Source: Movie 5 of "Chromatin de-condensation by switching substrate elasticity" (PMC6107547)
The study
The authors move SW480 human colorectal cancer cells between glass and a soft polyelectrolyte multilayer film (about 20 kPa, called E20) and examine survival, motility and chromatin organisation. They also use drugs that alter histone acetylation.

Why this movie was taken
It belongs to the drug experiments. Cells are on their first E20 seeding with trichostatin A (TSA, 50 nM), a histone deacetylase inhibitor used to keep chromatin in the open form; they were pre-treated for 24 h, then seeded with TSA still present. Filming starts after 24 h of culture; one image every 15 min for 20 h (clock printed, 00:00 to 20:00 h). Left: phase contrast with nuclei stained by Hoechst 33342 ("H42", blue). Right, "Cells tracking": the same field, nuclei in grey/white; software-tracked nuclei are filled with colours, with lines for their paths. Colours seem only to tell cells apart. Cells that died during filming were excluded from tracking analysis. Scale bar 100 µm.

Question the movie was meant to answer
How do TSA-treated cells behave on the soft film, in shape and in movement, over 20 h?

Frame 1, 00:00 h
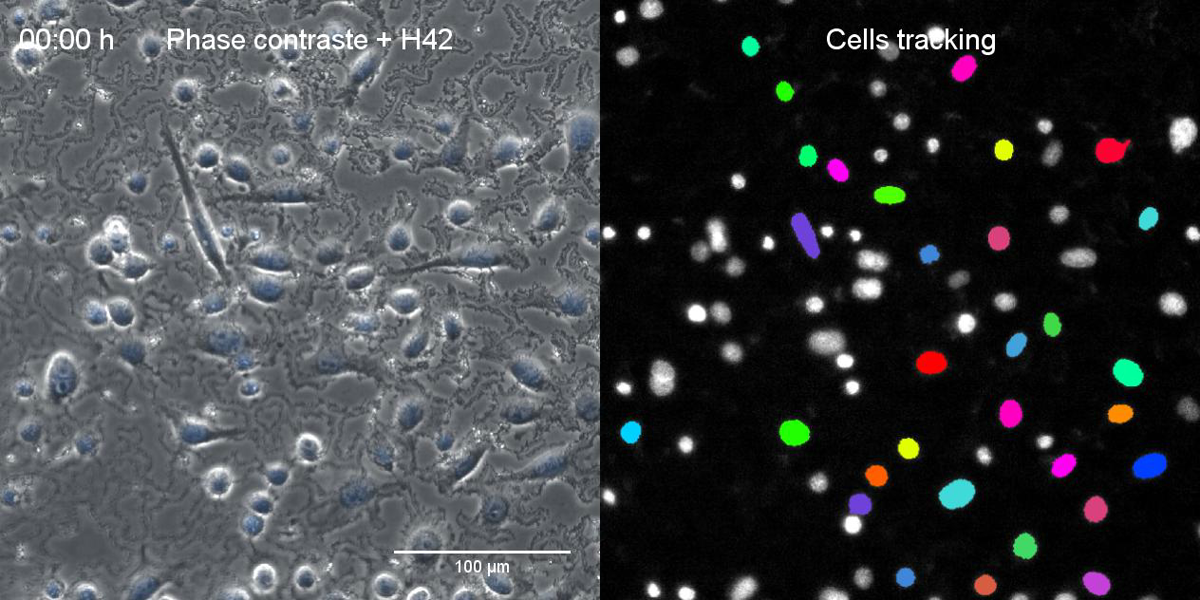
SW480 cells are colorectal cancer cells that grip a surface through integrin adhesions and pull on it with actomyosin. A soft film usually resists that pull less than glass, so adhesions tend to mature poorly and cells spread less. The cytoskeleton also passes force to the nucleus, where chromatin packing helps set stiffness. Histone deacetylases favour compact chromatin. TSA blocks them, so acetylation should build up and keep chromatin open. The experiment asks whether cells held in that state survive, spread and migrate on E20. Hoechst marks DNA, so it shows nuclear shape and condensation, not acetylation itself.

After 24 h on the film, the population is strikingly mixed. Many cells remain round and phase-bright, singly or in small clumps, so they are weakly spread. Others have attached and polarised, including spindle cells with long tapering processes, one nearly 100 µm long. Their nuclei are stretched along the cell axis, which suggests the cytoskeleton is shaping them. Large oval nuclei sit among small, compact, bright ones; the latter probably belong to dying or dead cells, though rounding or mitosis could look similar in one frame. Many of these compact nuclei are untracked, which fits the exclusion of dying cells. No paths exist yet, so motility is still unknown.

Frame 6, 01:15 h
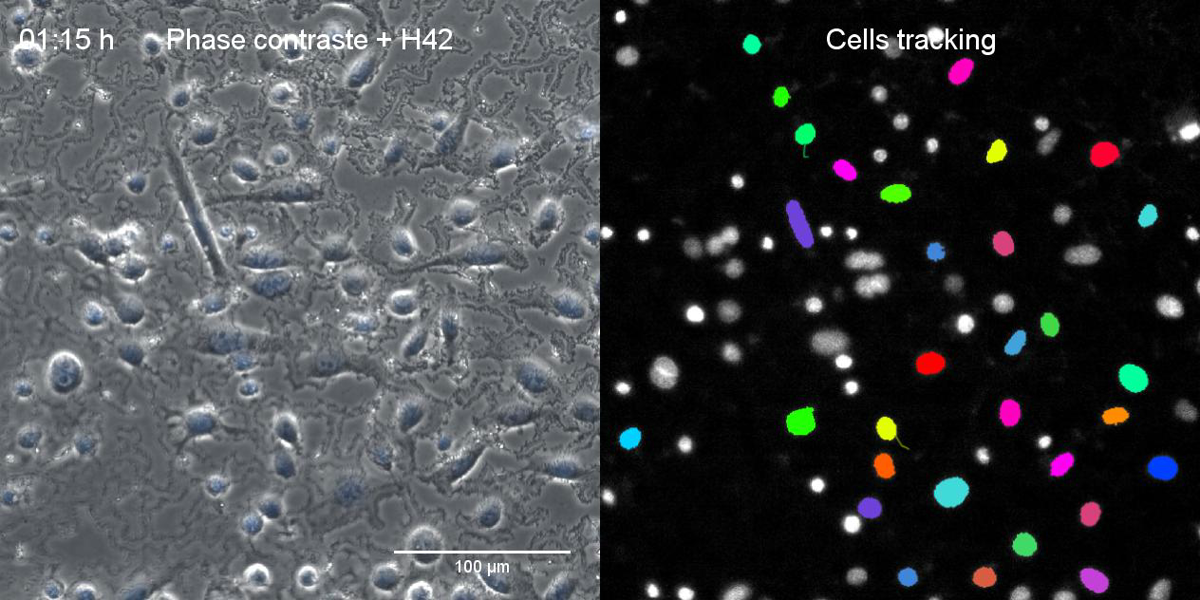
Motility on the film is uneven: a few TSA-treated cells migrate while most nuclei barely shift. One round, phase-bright cell becomes a tapered, elongated one, and its nucleus travels roughly 17 µm, so some rounded cells are viable and can still build adhesions and polarise, probably through Rac-driven protrusion. A spindle cell swaps its single long process for several short protrusions around the body, which suggests that its front-rear axis is unstable. The longest spindle cell keeps its shape while its stretched nucleus slides several micrometres along the axis, consistent with cytoskeletal pulling on the nucleus.

Death is also under way. A bright round cell below this shape-changing spindle cell shrinks as its nucleus becomes smaller and brighter between about 00:45 and 01:00, which fits apoptosis. At the field edge, a large nucleus collapses by 00:30 as the cell turns bright and ragged, again probably dying. Most nuclei that were already compact stay put, supporting the earlier death reading. Without an untreated comparison, none of this can be assigned to TSA.

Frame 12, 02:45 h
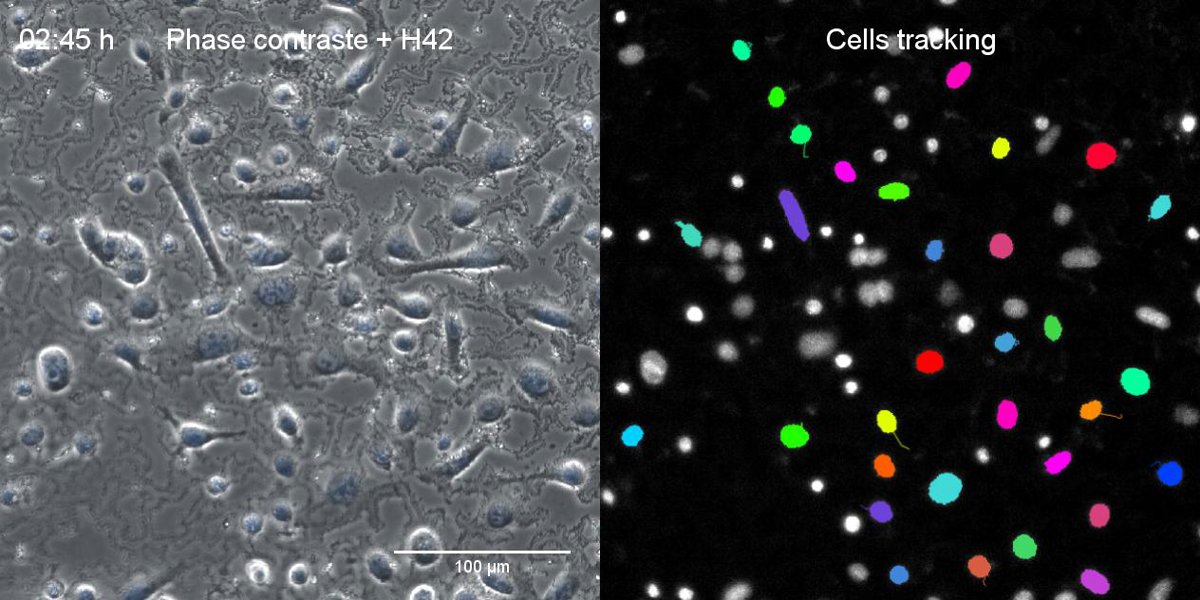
The living cells keep reshaping but convert little of it into sustained travel, and spreading appears reversible on this film. The multi-process cell rebuilds a long process from about 01:45 and becomes bipolar, while its nucleus shifts only about 9 µm, supporting an unstable polarity axis. The earlier fast migrant stalls, rounds up by 02:15 and is already tapering again at 02:45; another tapered cell, in the centre-right group, also rounds as its nucleus becomes less elongated. Such reversals could reflect adhesions that fail to hold under actomyosin pull.

Other cells go the opposite way. A rounded cell near the right edge becomes a spindle and its nucleus narrows with it, and a cell at the rim of the left clump elongates, so clumps hold viable cells. The longest spindle cell draws in its upper tip while its nucleus moves about 7 µm toward that end.

One nucleus advances roughly 14 µm. The compact nuclei barely move, and the ragged edge cell leaves a small, bright remnant, supporting its death.

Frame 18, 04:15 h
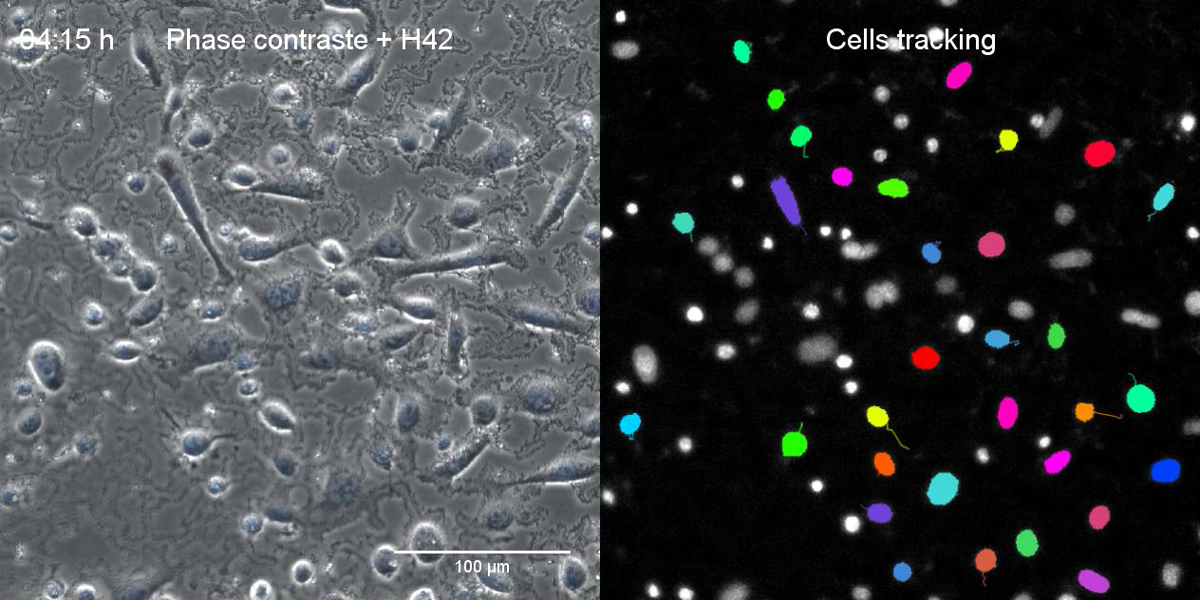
The living cells keep cycling between round and spindle forms, so rounding here is often a reversible loss of grip rather than death. The earlier fast migrant and a second bright, round cell both elongate again, and their nuclei advance only about 5 µm. One central cell stretches from about 03:00, its nucleus narrowing with it, then rounds by 04:15, consistent with weak adhesions repeatedly yielding to actomyosin tension. The body of the multi-process cell rounds too, yet thin processes stay stretched out from it, so only part of its grip seems to have gone.

Polarity is steadier in the upper right-edge spindle, which lengthens to about 50 µm while its nucleus moves about 6 µm. The longest spindle's nucleus slides another 9 µm toward its broad upper end while the thin tail stays anchored. One large, round nucleus moves about 10 µm, so spindle shape is not required for travel.

The left clump loosens into a row of rounder cells, including its formerly elongated rim cell, probably as contacts rearrange. No new nuclear collapse is evident.

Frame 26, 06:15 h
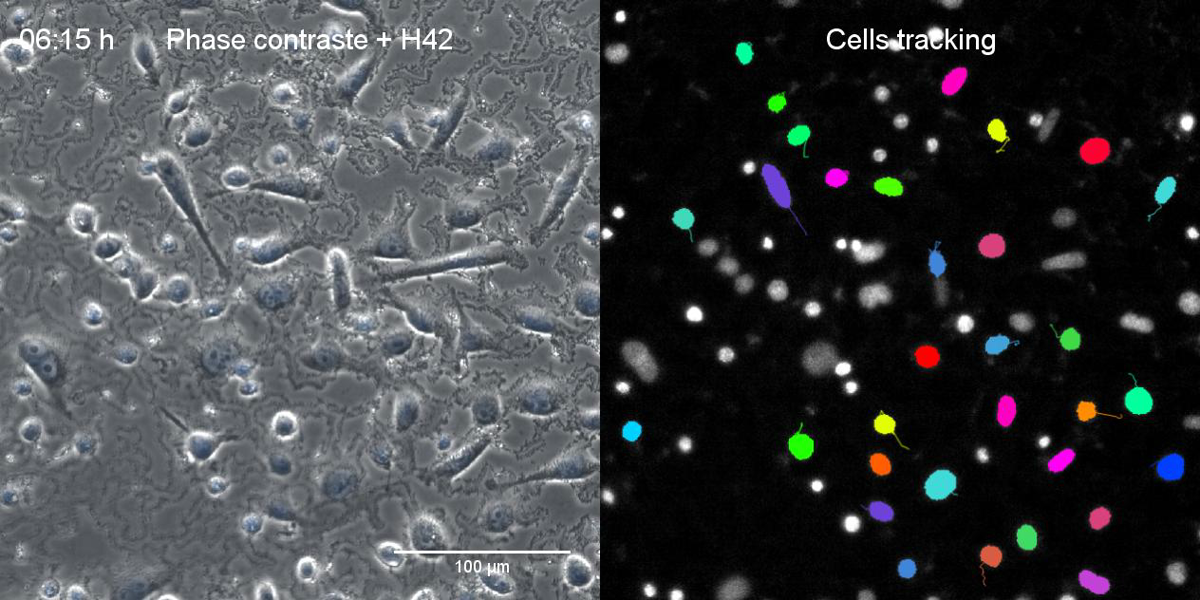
Shape change still outruns net travel, and a cell near the left row shows how weak grip can produce sudden movement. It stretches into a spindle by 05:00, then shortens toward one end by 05:15, carrying its nucleus about 17 µm before settling as a round cell. An adhesion probably failed, letting actomyosin tension recoil the body; this was not sustained migration.

The fast migrant rounds by 05:00 and stays nearly round, its nucleus slipping back about 6 µm without visible division. Conversely, the large left-edge cell loses its bright rim as it flattens and tapers, revealing two nuclei side by side, so it is binucleate. Two central cells draw into one elongated body and both nuclei narrow along its axis, suggesting close contact and alignment; fusion cannot be judged.

The longest spindle's nucleus advances another 10 µm. Beside its upper end, and beside another cell, compact nuclei shift about 10 µm. Living neighbours are probably dragging these presumed dead cells, so such movement need not mean viability.

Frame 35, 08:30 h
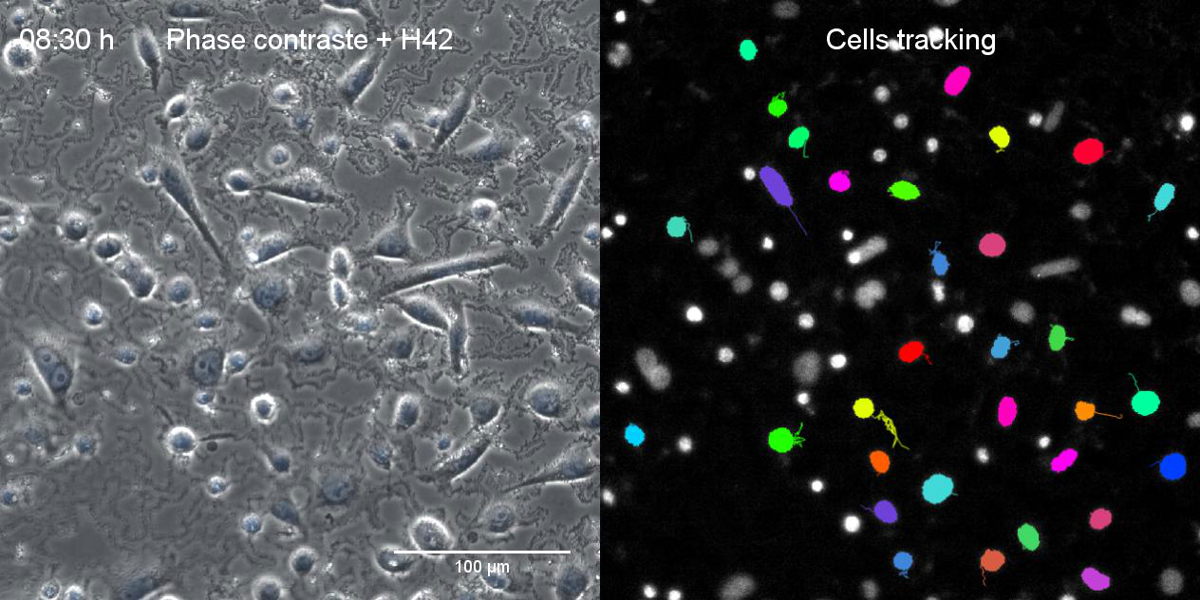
The paired central cells come apart, showing that their single elongated body was close contact rather than stable fusion. A constriction appears between them by 07:45, and by 08:30 two bright, shortened bodies sit end to end. The lower nucleus brightens from about 07:30, then becomes small and pinched. This is probably early apoptosis, although mitotic condensation is not excluded.

Grip remains unreliable elsewhere. The multi-process cell stretches out by 06:30, then pulls toward one end by 07:00, carrying its nucleus about 7 µm. It stays round on a thin, still-anchored tail, consistent with tension releasing its weaker contacts. The round, bright former migrant shifts back about 13 µm by 07:15, then reverses about 27 µm by 08:30, lengthening only briefly around 08:00. It may be crawling in short bursts, or be loosely attached and pushed.

On the right side, one flattened cell rounds after 08:15, while another narrows into a spindle together with its nucleus. The longest spindle's nucleus stops advancing, so its earlier directional movement has paused.

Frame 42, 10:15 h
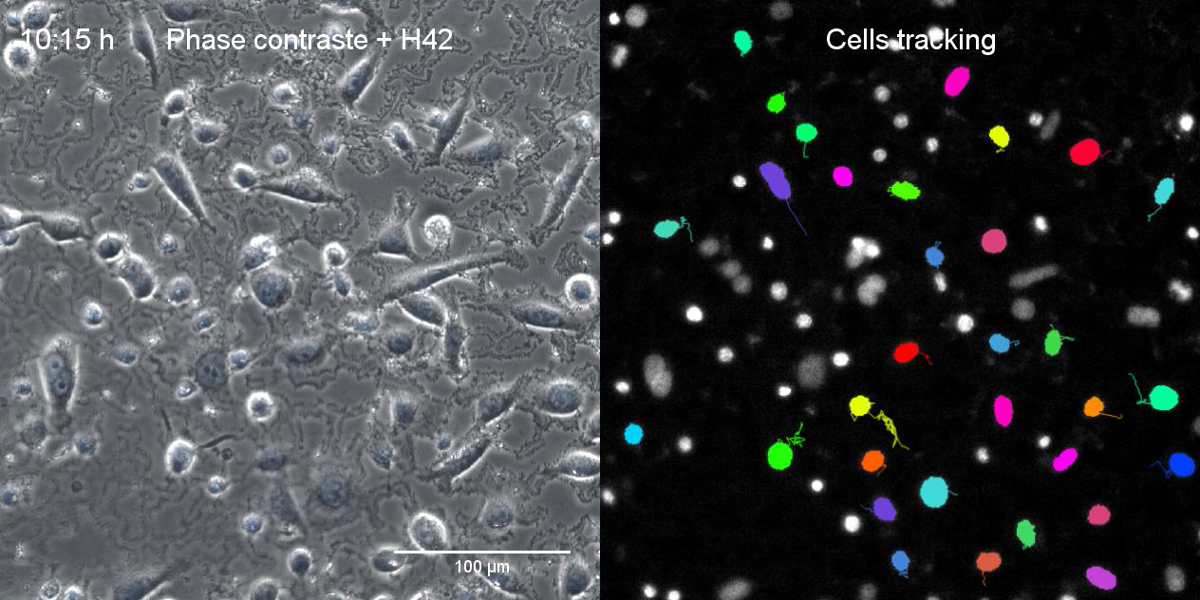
A cell that rounded on the right side now goes through probable apoptosis. It turns ragged and blebbed by 08:45, when actomyosin is probably squeezing the cortex, and its nucleus becomes small and very bright by 09:30. The condensed body shifts about 24 µm as it loses its footing and does not spread again, unlike the cells that round reversibly. In the separated central pair, the lower nucleus stays small and bright without forming daughters, which favours death over mitosis.

A long spindle in the centre-right group, untracked by the software, now migrates: its strongly stretched nucleus advances about 13 µm toward the field centre while the body keeps its axis. The longest spindle instead releases much of its thin tail between 09:30 and 09:45, yet its nucleus gains only about 3 µm. Its rear contact probably failed without the front driving it forward.

Grip is still being rebuilt elsewhere: a round cell by the left row draws out into a spindle, its nucleus narrowing with it, and a right-side nucleus advances about 10 µm. A right-edge cell rounds from 09:45, and by 10:15 its chromatin is bright and gathered into an uneven band, which suggests entry into mitosis.

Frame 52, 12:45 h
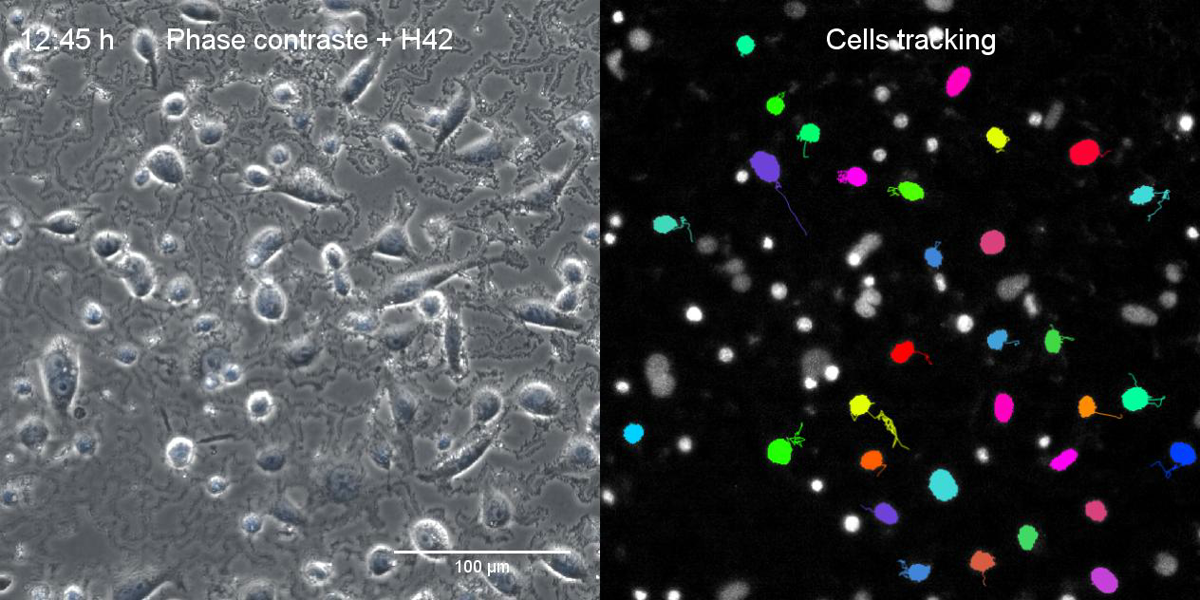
Some of the rounding now proves to be mitosis, so cells can still proliferate on E20 with TSA present. The right-edge cell's chromatin forms a compact bar by 10:30 and separates by 11:00, leaving two adjoining daughters whose nuclei dim. A central cell rounds by 11:00 as its DNA condenses; its bar-like metaphase plate, visible by 11:30, has not separated by 12:45. Softness alone might delay it: only 16 of 161 mitotic SW480 cells on E20 finished within 2.5 h in earlier work (PMC3805547). TSA cannot be blamed here.

Beside this cell, the untracked long spindle keeps migrating. Its nucleus gains another 13 µm toward the field centre and shortens from about three times to less than twice as long as wide, as if entering a broader front. The upper right-edge spindle reverses: it extends a new end toward the field centre, and its nucleus turns back about 13 µm, mostly after 11:30. The longest spindle collapses into a rounded body by 10:45; its nucleus advances about 10 µm, then nearly stops, consistent with recoil.

The blebbed apoptotic cell's bright nucleus disappears by 11:00, probably through detachment or disintegration. One right-side cell retraces its path by about 16 µm.

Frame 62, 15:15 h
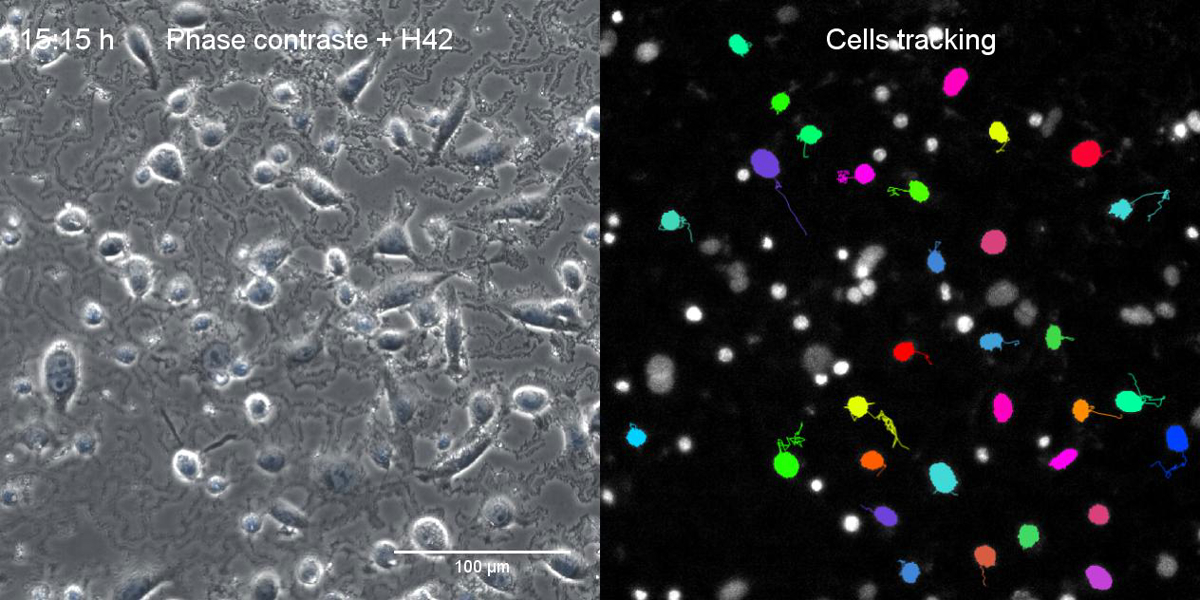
The central mitosis passes metaphase but probably fails cytokinesis. Its plate persists until 13:15, roughly two hours after the cell rounded, then its chromatin separates and the cell pinches into two lobes by 13:30, so the delay was not a permanent arrest. The lobes merge from 13:45, and by 14:15 a single rounded outline encloses both chromatin masses; by 15:15 they look like one dim, lobed nucleus as the cell flattens. A regressed furrow leaving a binucleate cell fits best, although overlapping daughters are not excluded. In contrast, one daughter of the earlier right-edge division spreads beside a neighbouring spindle cell, showing that it can rebuild adhesions.

The upper right-edge spindle keeps to its new direction, carrying its nucleus about 14 µm further, away from its long trailing process. The untracked centre-right spindle gains about 7 µm and thins its trailing process after 14:45, as expected when rear grip loosens behind an advancing cell. The left-row spindle rounds again, while the round former migrant shifts about 9 µm and returns, consistent with loose attachment.

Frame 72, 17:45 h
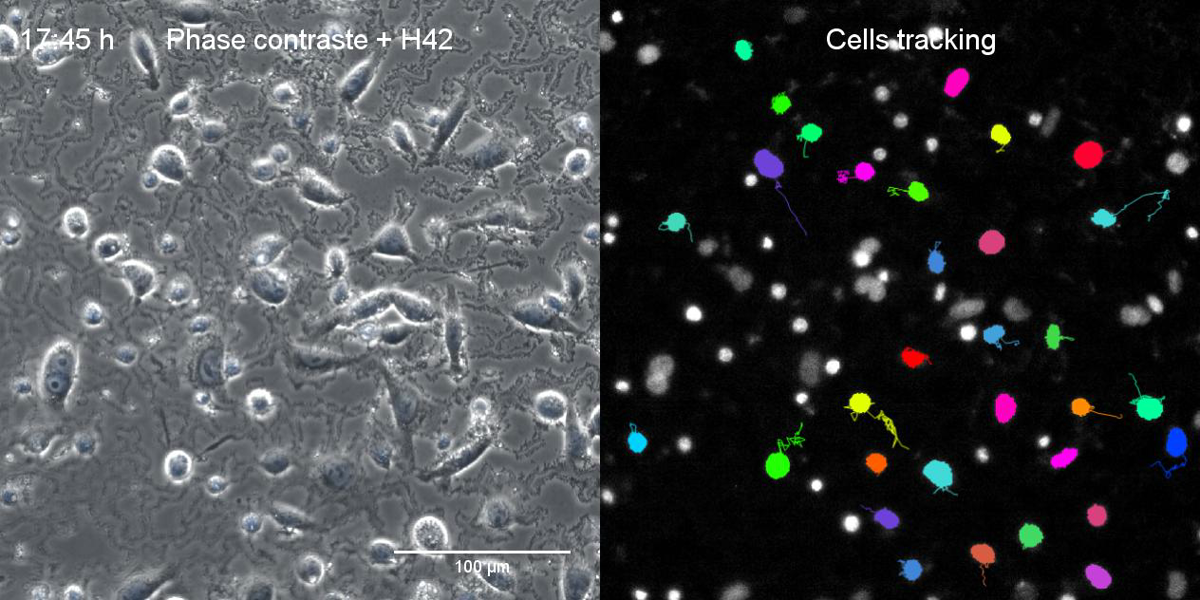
One cell now migrates clearly: the untracked spindle of the centre-right group. As its trailing process thins away, its nucleus advances about 20 µm further toward the field centre between roughly 15:45 and 17:45, lengthening as the body extends, which suggests coordinated protrusion, grip and rear release rather than one sudden recoil. The displayed paths miss this movement. The upper right-edge spindle also loses its trailing process and gains about 11 µm, mostly by 16:45.

Death strikes one of the cells born during the movie. The right-edge daughter that had spread condenses its nucleus into a small, bright oval by 16:45, and its body turns ragged by 17:45, probably apoptosis about six hours after division. On the right side, another cell starts to bleb at 17:30.

Adhesion elsewhere stays reversible: the left-row cell tapers again by 16:30, then rounds by 17:45. A round lower-left cell shows little nuclear travel although it has lost one thin process. Near the upper centre, a cell with two touching nuclei, paired since early in the movie, re-spreads by 16:45; its nuclei broaden and dim as the body flattens, without any mitosis having been seen.

